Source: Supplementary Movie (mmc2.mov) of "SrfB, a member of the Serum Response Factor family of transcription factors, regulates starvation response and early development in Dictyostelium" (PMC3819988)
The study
The authors disrupt srfB, a gene related to Serum Response Factor, in the social amoeba Dictyostelium discoideum, and compare mutant and wild-type cells in growth, starvation response, chemotaxis, cell adhesion and development.

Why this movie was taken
It is part of the chemotaxis assay. The label "ax4t5" indicates AX4, the wild-type parent strain; "t5" may mean 5 h of starvation, but this is not stated. Cells were starved in shaken suspension, plated on a glass-based dish and stimulated locally by a microcapillary filled with 1.0 mM cAMP; its tip is near the middle of the field, entering from the left. Single panel, transmitted light (DIC), no fluorescent marker. The objective was 20× or 100×; which one is not stated, and there is no scale bar. The printed clock runs from 18:31:29 to 18:58:38, about 27 min. "120H" is probably a video-recorder setting. Whether these cells had earlier cAMP pulses is not stated.

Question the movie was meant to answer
How do starved wild-type cells move, change shape and arrange themselves over time when cAMP diffuses from a microcapillary?

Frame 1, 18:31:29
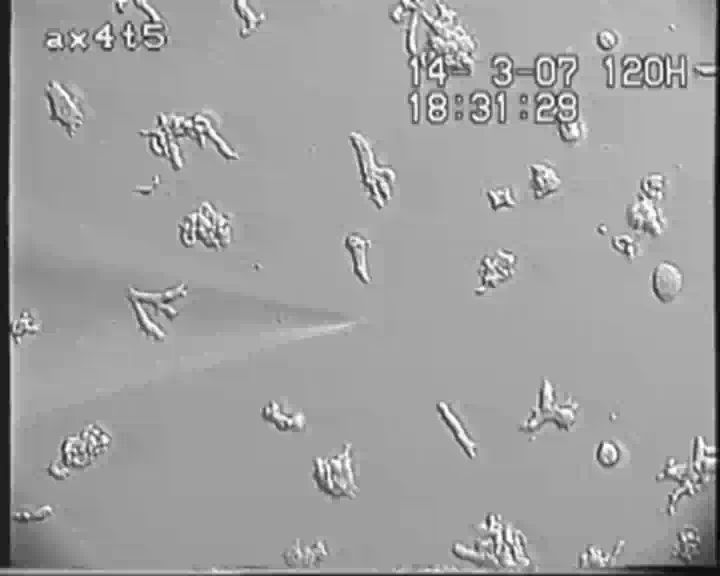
These are starved wild-type Dictyostelium amoebae, which have left growth and are preparing to aggregate. In aggregation-competent cells, cAMP is known to bind the receptor cAR1 and act through G proteins and Ras to drive actin polymerisation at the front, while myosin II contracts the rear and sides. Cells also synthesise and release cAMP, relaying the signal to neighbours, and degrade it with phosphodiesterase. Starvation-induced adhesion proteins let them join into streams. The capillary replaces a natural aggregation centre with a fixed cAMP source, testing whether cells can read the gradient, polarise, migrate and line up.

The population already looks developed: many cells are slender and elongated, and most sit in small clumps, some side by side or branching, probably cohering since shaken suspension. A few remain rounded, so competence is probably uneven. The cells have not gathered at the source; the area immediately around the tip is empty and clumps are scattered across the dish. The single cell just above the tip, the rod-shaped cell or cell pair below it, and the comb-like group nearby have long axes roughly toward it. That could be early orientation or chance; one frame cannot show direction of movement or when cAMP exposure began.

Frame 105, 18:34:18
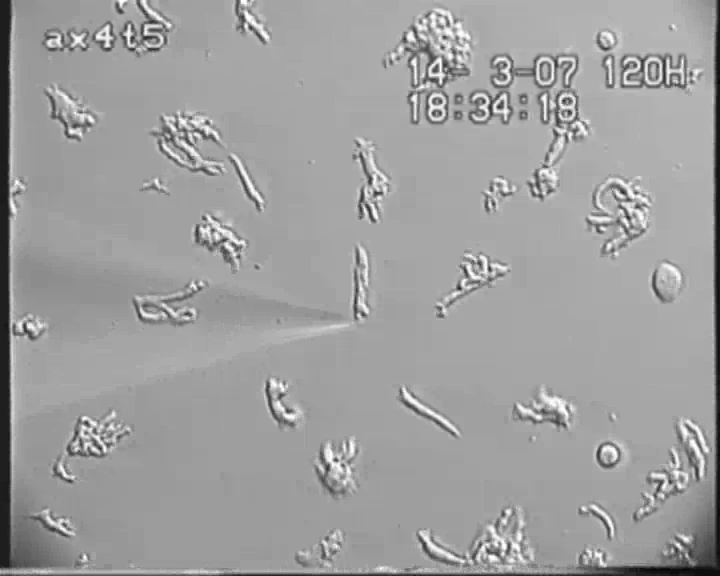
The amoebae are now reading the gradient: cells on several sides of the capillary are advancing toward its tip, so the early alignment noted before was probably real orientation. The cell above the tip has reached it, its front advancing farther than its rear, so it has also lengthened. The rod-shaped cell below has turned and crawled tipward. Convergence from different directions, while two rounded cells stay put, argues against fluid drift; those two are probably unresponsive.

Clumps respond by sending out individual cells. The group right of the tip steadily extends a slender leader toward it, and a cell from the upper-left clump pulls away tipward until its link to the clump is a bare thread. Traction at these fronts apparently begins to overcome adhesion. Actin is probably being concentrated at up-gradient ends, with myosin II suppressing other protrusions: the group on the lower right loses its upward arm and extends sideways toward the source side, and the branched group across the capillary shaft swings its one stray arm round so that all three point sourceward. Not every protrusion points there, so relayed cAMP or contacts with neighbours may compete.

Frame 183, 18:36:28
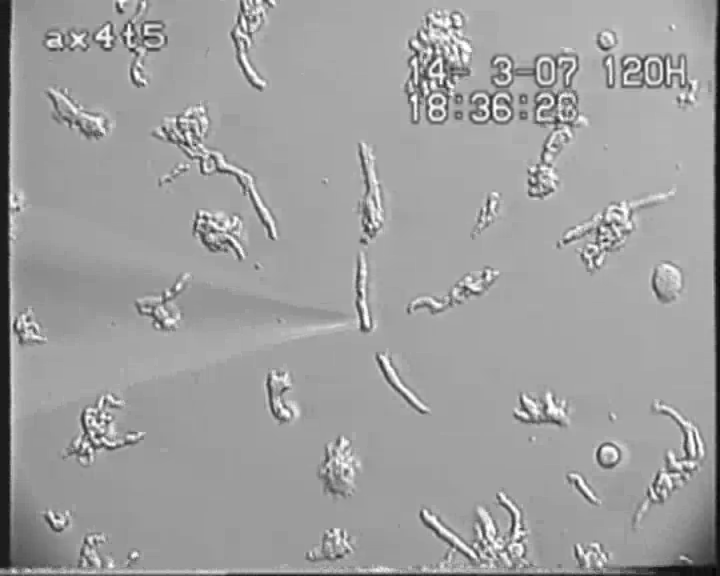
The amoebae are moving from individual orientation to files, with leaders climbing the gradient and neighbours falling in behind. The group above the tip has drawn its several fronts into one tapering column, now almost touching the rear of the cell at the source. The group right of the tip has folded its side arms into a narrow chain behind its leader. The upper-left leader parts from the last thread to its clump, but within about half a minute the front of another cell from the same clump meets its rear and turns it into the head of a file. Head-to-tail order probably reflects end-to-end adhesion plus cAMP released by the cells ahead, though the shared gradient alone could also align them; in other work streaming depends on the adenylyl cyclase ACA being enriched at the cell rear [PMC5445419].

The rod below advances by about half its length, front and rear together, so protrusion and rear contraction are well matched. The cell at the source barely moves, probably because little gradient remains for it to climb.

Response is still uneven. The far-right group extends one arm tipward and another away, its outer end blurred as if lifted off the glass, and the rounded cells remain inert.

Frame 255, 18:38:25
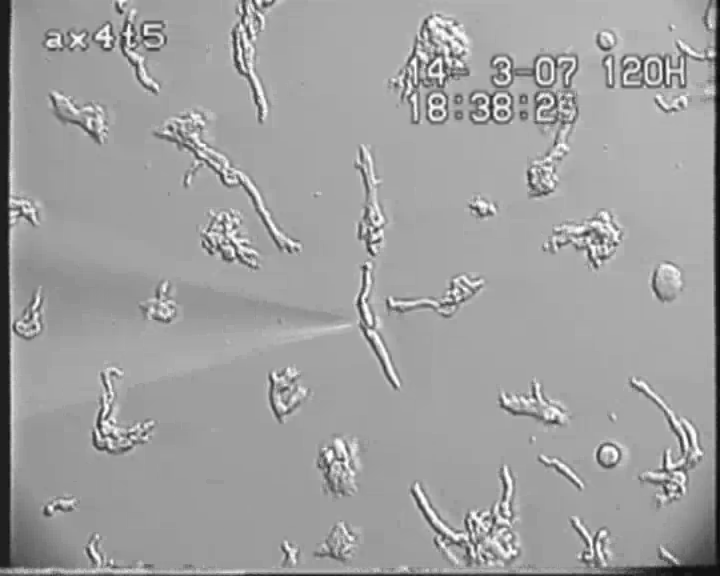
The amoebae are carrying the response out to the edge of the field, withdrawing extensions that face away from the source and lengthening those that climb the gradient. The far-right group swings in and absorbs its outward arm, keeping a tipward lobe; the far lower-right group draws in its tail as its leader advances, and both arms at the bottom lengthen. Actin probably persists at up-gradient fronts while myosin II contracts elsewhere.

Near the source, the rod reaches the resident cell and stops end to end with it. The resident had begun to buckle before clear contact, so it is probably trying new directions where the gradient gives little guidance, rather than simply being pushed. The chain on the right nearly joins them.

The upper-left leader splits its front while veering tipward, as if choosing between competing pseudopods. Steering still fails in places: the group across the capillary shaft sends an arm sourceward, then withdraws it and extends upward again, so a stable front is not guaranteed.

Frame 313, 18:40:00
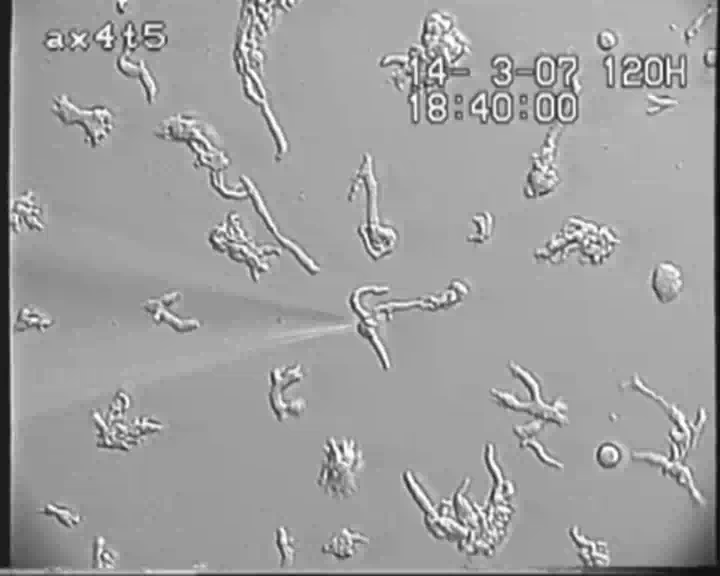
The amoebae nearest the source are beginning to cluster, while those farther out keep streaming inward. The resident cell lifts its former rear, which blurs as it reaches the column above and so probably peeled off the glass, then swings it away and folds it toward the right-hand chain; at the source it probably has little gradient left to hold its polarity. The chain's leader then slides under this hook to meet the resident, and the rod below closes up. cAMP from neighbours or adhesion could be steering these contacts.

Farther out, the upper-left leader resolves its forked front into one tip and advances, probably because one pseudopod won. Its follower buckles into a loop against its rear, so the file remains connected but poorly matched in speed. The top leader also moves in, and the clump beside the capillary builds a single sourceward front.

Progress is not universal: the column above stalls and curls its front, and both groups on the lower right grow an outward arm. The group across the capillary shaft withdraws its upward arm, while its sourceward arm persists.

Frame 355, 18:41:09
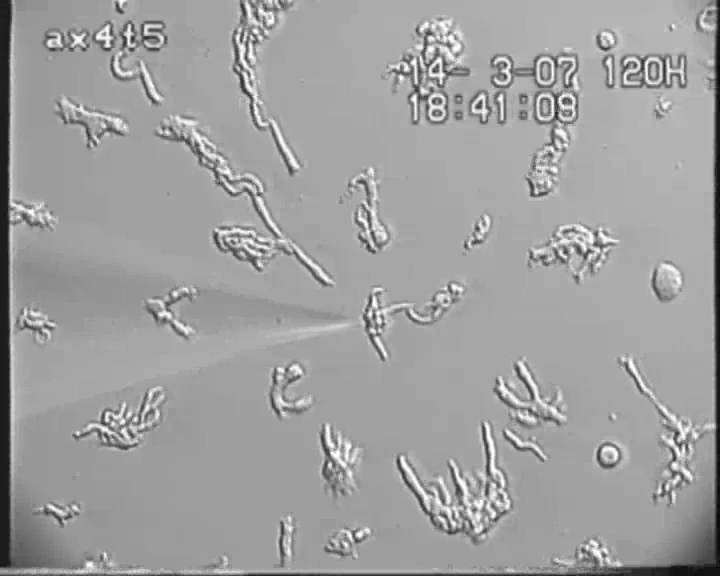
The amoebae at the source are now packing together instead of lying end to end. The resident cell draws in its hooked end and becomes part of a compact, upright knot at the tip, with the rod still attached below. Adhesion and rear contraction probably now outweigh directed crawling, perhaps because cells at the tip have little gradient left to follow. The chain's leader hardly advances while its follower bows into a loop behind it, probably because the rear keeps pushing against a stalled front.

Farther out, the upper-left leader keeps closing on the tip and its follower's tight loop opens into a bend, so the file is still linked. The top leader advances too, but its follower kinks. In the bottom group a middle front grows between the two arms, and the small clump nearby raises its own front, so competence is spreading to more cells or simply becoming visible.

Arm choice is imperfect: the far lower-right group withdraws a source-facing arm and straightens its leader, and the group across the capillary shaft forks again. Between the lower-right groups, a lone slender cell that had brushed its neighbours draws clear again, so contact does not always become adhesion.

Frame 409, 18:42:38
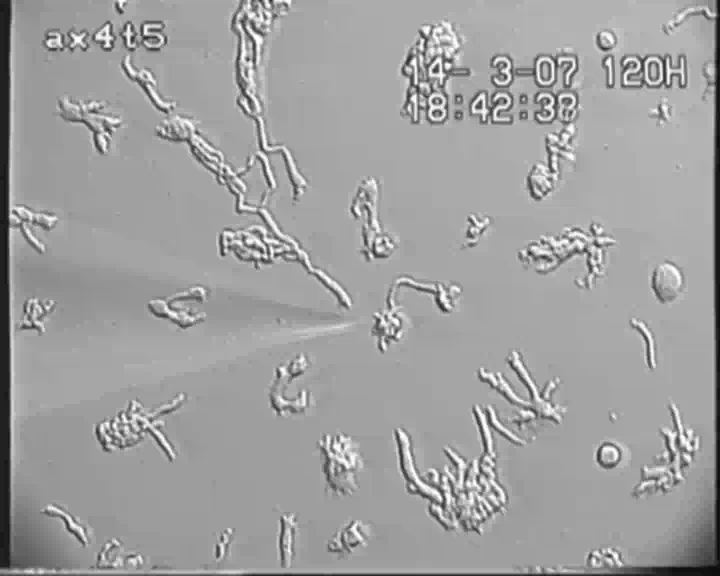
The amoebae are forming an aggregate at the source, while the incoming files begin to link sideways. The upright knot and attached rod contract into a rounded cluster just off the tip; adhesion and cortical contraction probably outweigh polarised crawling here. The chain's follower straightens its loop, so it was not permanently jammed, but the chain then bows into an arch still attached to the cluster, probably as its rear keeps pushing.

The upper-left leader nears the tip. Behind it, the follower's bend grows into a loop that reaches the top file, whose own front now forks; contact, or cAMP released by neighbours, could be joining the two streams. Farther back, a hooked straggler straightens and reaches the file's rear.

Adhesion is made and broken: the far lower-right leader stretches its link to a thread and breaks free, while the lone slender cell joins the bottom group's right arm, front to front. The small clump beside that group loses its distinct front, so its response was not sustained.

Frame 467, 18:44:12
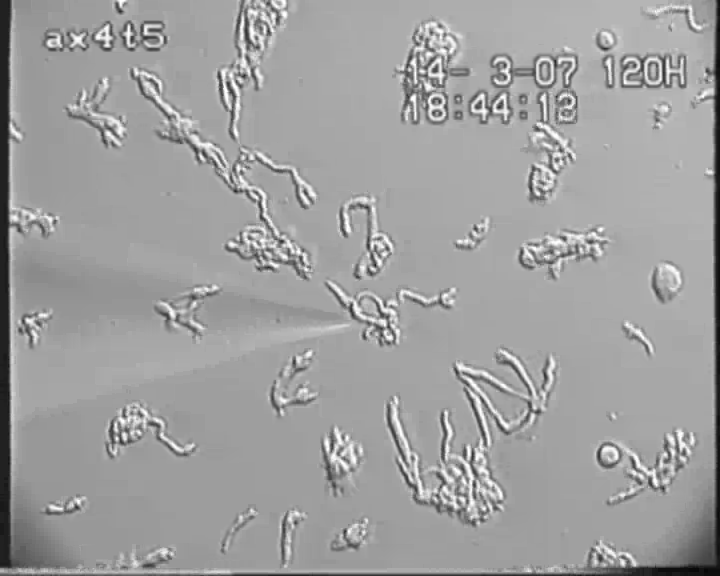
The cluster at the source is recruiting a new cell while the files feeding it break and rejoin, so adhesion here is a working, reversible link. The upper-left leader makes contact as the cluster sends out a looping cell on that side; about twenty seconds later, after its rear thins to a thread, the leader detaches from its followers and stays at the cluster. Traction at its front, plus rear contraction, probably outweighed end-to-end adhesion. The right-hand chain thins and blurs, probably lifted off the glass under tension, but stays attached and settles again.

Farther back, the top file's forked front separates, or nearly so, from its column while staying joined to the upper-left file. The bottom group's middle front lengthens tipward, and its right arm meets the lower-right group's source-facing arm tip to tip, linking the two groups.

Steering still fails: the lower-left group's source-facing arm swings upward, blurs and is lost, while the arm pointing away lengthens. The column above the tip pushes a hooked extension outward, so its lower, sourceward end does not yet dominate.

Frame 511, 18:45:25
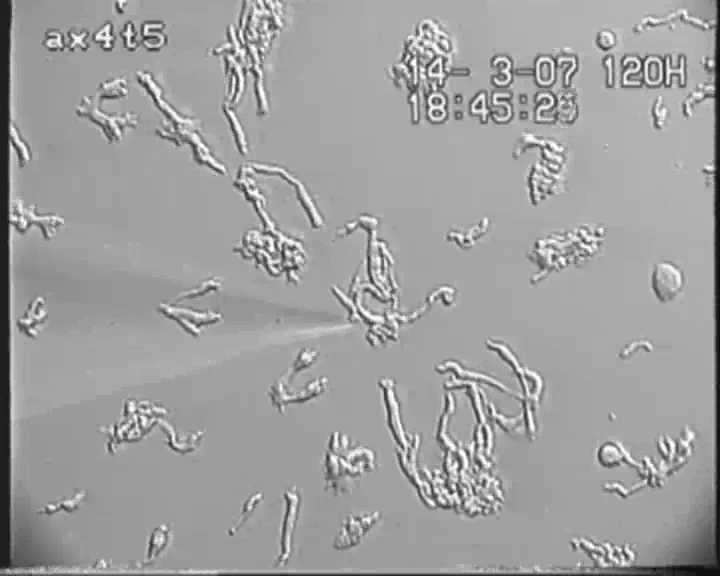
The amoebae are consolidating the aggregate: the column above the tip, which stalled earlier, now drives its lower end into the cluster's looped cell and joins it. Its sourceward front has therefore won, although the outer hook persists, so polarity is not yet uniform along the column. Proximity to the cluster may help, through released cAMP or adhesion once they touch.

The right-hand chain appears to separate briefly from the cluster, then is linked by a thin process while its outer end curls up. Its rear is probably still pushing or contracting against a poorly anchored front.

The upper-left file breaks in the middle. Its forward part stays joined to the clump beside the capillary, while the top file's former front straightens and lengthens tipward, probably because one front has suppressed its rival.

In the bottom group, the middle front grows until it meets the right arm near its tip. The lower-right group folds in its outward arm, but the far end then extends away from the source, so correction remains incomplete.

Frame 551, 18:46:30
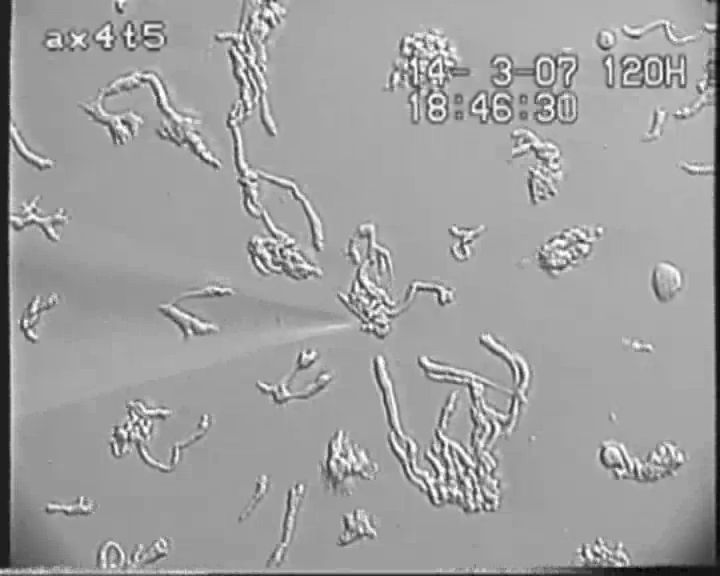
The amoebae are turning the loose junction at the source into a compact aggregate: the column above feeds its lower end into the looped cell, the open ring fills within about half a minute, and the column's outer hook folds down alongside it. Chemotaxis probably delivers these cells, while adhesion and cortical contraction pack them. The right-hand chain uncurls its outer end but stays bent on its thin link, so it still gains little ground.

Streams are also being rebuilt. The top column lengthens downward and rejoins its lost front, while the clump beside the capillary sharpens toward the tip. The broken upper-left file instead bends its rear onto a neighbouring group, so local contact or relayed cAMP may compete with the capillary.

In the bottom group, packed cells straighten into parallel rows behind the advancing left arm, so polarity is spreading to its rear. The middle front drops away from the right arm, making that contact brief, whereas the right arm's tip now runs beside the lower-right group's arm. That group withdraws its outward end, completing the earlier correction.

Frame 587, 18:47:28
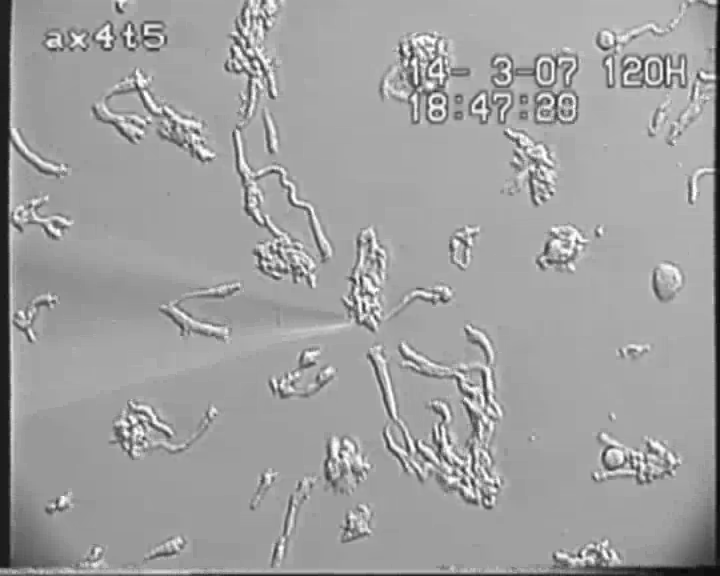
The amoebae at the source are tightening into a compact column, while files reaching them pull against slower rears. The column's remaining gaps close and its lower end tapers toward the capillary, probably through continued adhesion and contraction. The right-hand chain straightens while its link thins to a fine process, still attached, as if stretched between the moving cluster and a slower rear.

In the bottom group, the left leader comes almost within touching distance of the cluster while cells behind it spread apart into an open loop. The packed rear loses its parallel rows, so the alignment noted before was brief, and the middle front curls into a hook. The right arm and the lower-right group instead draw together into a shared column, whose inner front advances; side-to-side adhesion probably stabilises this merger.

Nearer the top, the file's leader advances as its rear kinks, and the clump beside the capillary loses its sharp front. At the far lower right, neighbours push fronts past both sides of a rounded cell that stays inert, again showing that competence differs between touching cells.

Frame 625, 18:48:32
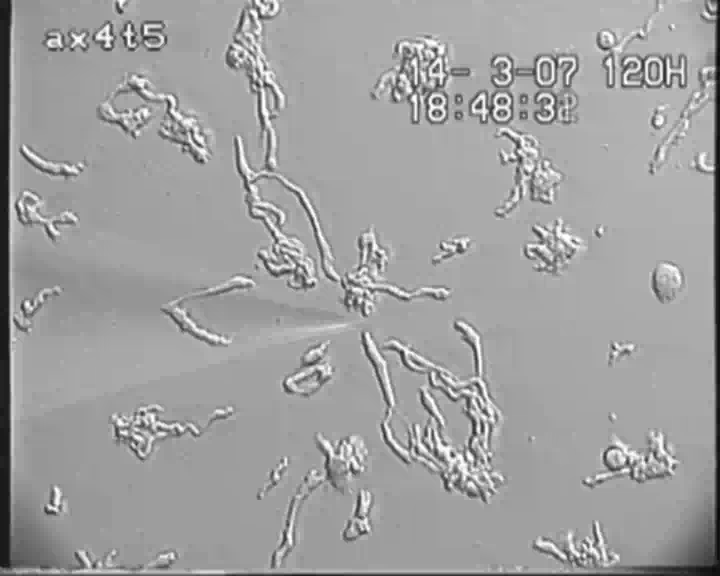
The amoebae are feeding another stream into the aggregate: the top file's leader straightens its kinks and reaches the cluster late in the interval. Behind it, the upper column loses its old link and its separate sourceward cell descends onto the file's bend, so the stream is rerouted rather than cut, probably by reversible adhesion. The cluster draws in its tapered end and rounds up just off the tip, as cortical contraction might do. The right-hand chain's link thickens and firmly rejoins it, so a thinned contact can recover.

Below, the left leader advances but still has not joined the cluster, partly because the cluster drew back. One side of the loop behind it lets go, leaving a single follower. The middle front uncurls and points sourceward, while the shared column's two fronts separate, then rejoin.

Farther out, the upper-right group and the small group nearer the cluster extend sourceward, so recruitment is still spreading, while the isolated rounded cell stays inert.

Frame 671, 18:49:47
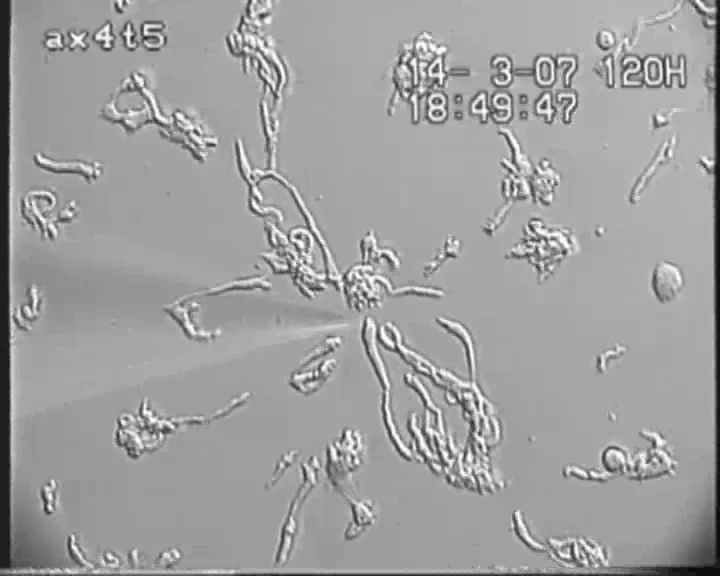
The amoebae are compacting the aggregate at the source while more streams close in. The cluster rounds into a tight ball a little way off the tip, consistent with adhesion and cortical contraction outweighing the pull of the gradient. The clump beside the capillary, whose front had blunted, extends again and touches the cluster where the top file's leader joined; that contact probably helps hold it there.

Below, the left leader reaches the tip but still stops just short of the cluster. The shared column advances behind two fronts that separate, then meet again as a closed loop, so neighbouring fronts can re-adhere without one winning. Its outer arm bends tipward, the middle front advances, and rear cells realign into parallel rows, so that alignment can recover.

Across the capillary shaft, a bent file extends its sourceward arm while its other arm shortens and hooks, probably as contraction suppresses the losing front. Sourceward fronts lengthen in the lower-left and bottom-right groups, so distant cells are still responding. The right-hand chain remains attached, with little net progress.

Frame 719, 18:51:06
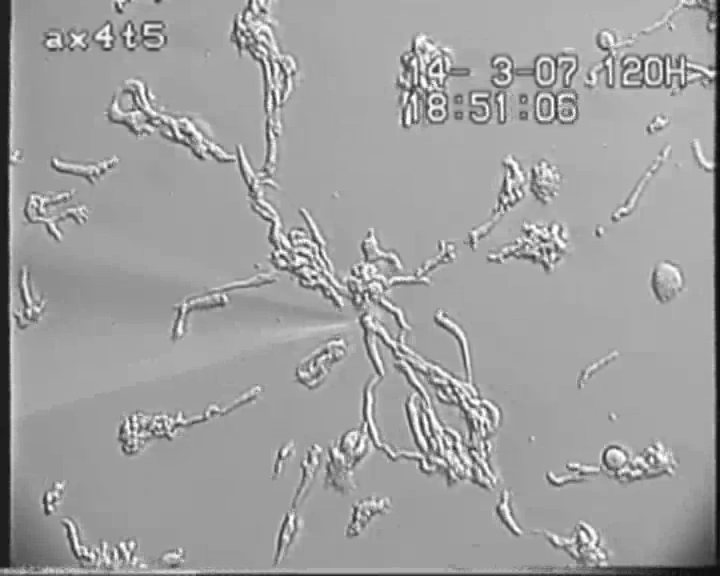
The amoebae are connecting the lower streams to the aggregate. The shared column's closed loop opens and its two fronts take separate routes: one swings up to the cluster and joins it, while the other runs to the left leader's tip. Neither had to be suppressed because they probably belong to different cells. The joined cell is then stretched between cluster and column, its rear drawn out to a thread. The left leader comes up to the cluster's underside but touches it for only about ten seconds before a gap shows again, and its follower straightens as its rear is drawn thin. The middle front meets the shared column, turning parallel arms into a branching stream.

Above, the top file's leader lets go at its rear and shortens, consistent with myosin II-driven retraction once its front is anchored at the cluster. The upper-left group extends to the file it leaves behind, so recruitment continues despite the break. A small sourceward cell contacts the right-hand chain, and the upper-right group closes in behind it; adhesion and relayed cAMP could both favour such end-to-end joining. The large isolated rounded cell remains inert.

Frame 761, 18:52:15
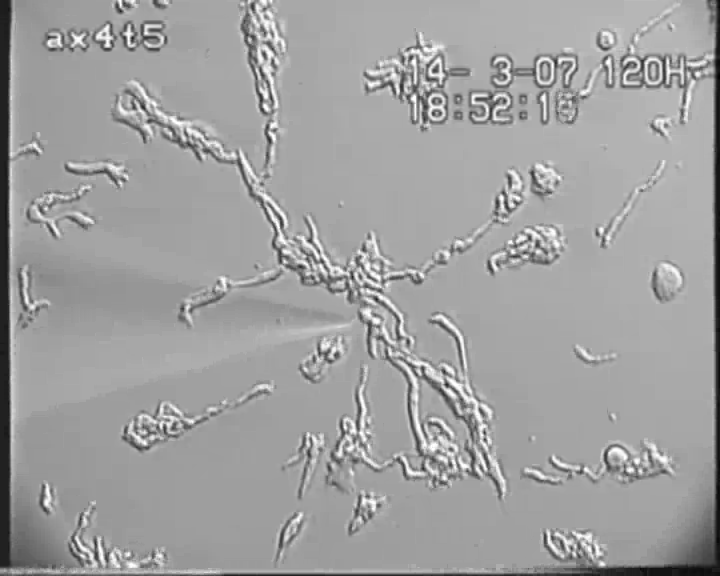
The amoebae now join separate streams into near-continuous files, while the left leader gives up its followers as it reaches the aggregate. The upper-right group's front meets the right-hand chain end to end, so cells now run in a beaded line to the cluster, consistent with adhesion and possibly relayed cAMP. On the other side, the clump beside the capillary and the top file's leader broaden their junction with the cluster.

Below the cluster, the bridging cell first parts from the shared column at its stretched rear; within about half a minute a front from the column reaches up and catches it, so the link is remade. The gap in front of the left leader persists for much of the interval, then closes. The leader shortens and snaps away from its follower, as myosin II-driven rear contraction against an anchored front could do. The middle front instead stretches into a long cell between the shared column and its packed rear, where parallel rows give way to a loop.

At the lower right, a cell soon breaks its thread to the group behind and attaches to the column's tail. The isolated rounded cell stays inert.

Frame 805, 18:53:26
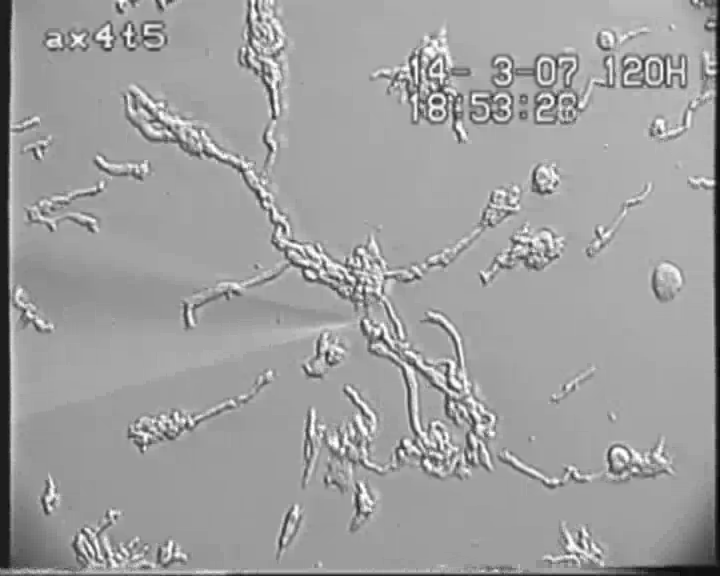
The amoebae are reinforcing the upper streams while the lower stream loses most of its hold on the aggregate. The upper-left file draws its loose spur and loops into a thick, continuous bundle, and the right-hand chain loses its beaded gaps as cells elongate end to end and the group behind closes up; adhesion and forward traction probably both contribute.

Below the cluster, the left leader's union was again short-lived: a gap reopens at the tip, leaving a single cell on one side as the clear bridge. The cluster is compacting, so contraction probably pulled apart a weak contact. The follower left behind blurs and sways, probably lifted off the glass, then settles and bends toward the tip, so losing its leader did not abolish its response.

At the lower right, the column's tail retracts while a chain lengthens toward it from the group holding an inert rounded cell. The group near the top also sends a process sourceward, so recruitment continues at the edges.

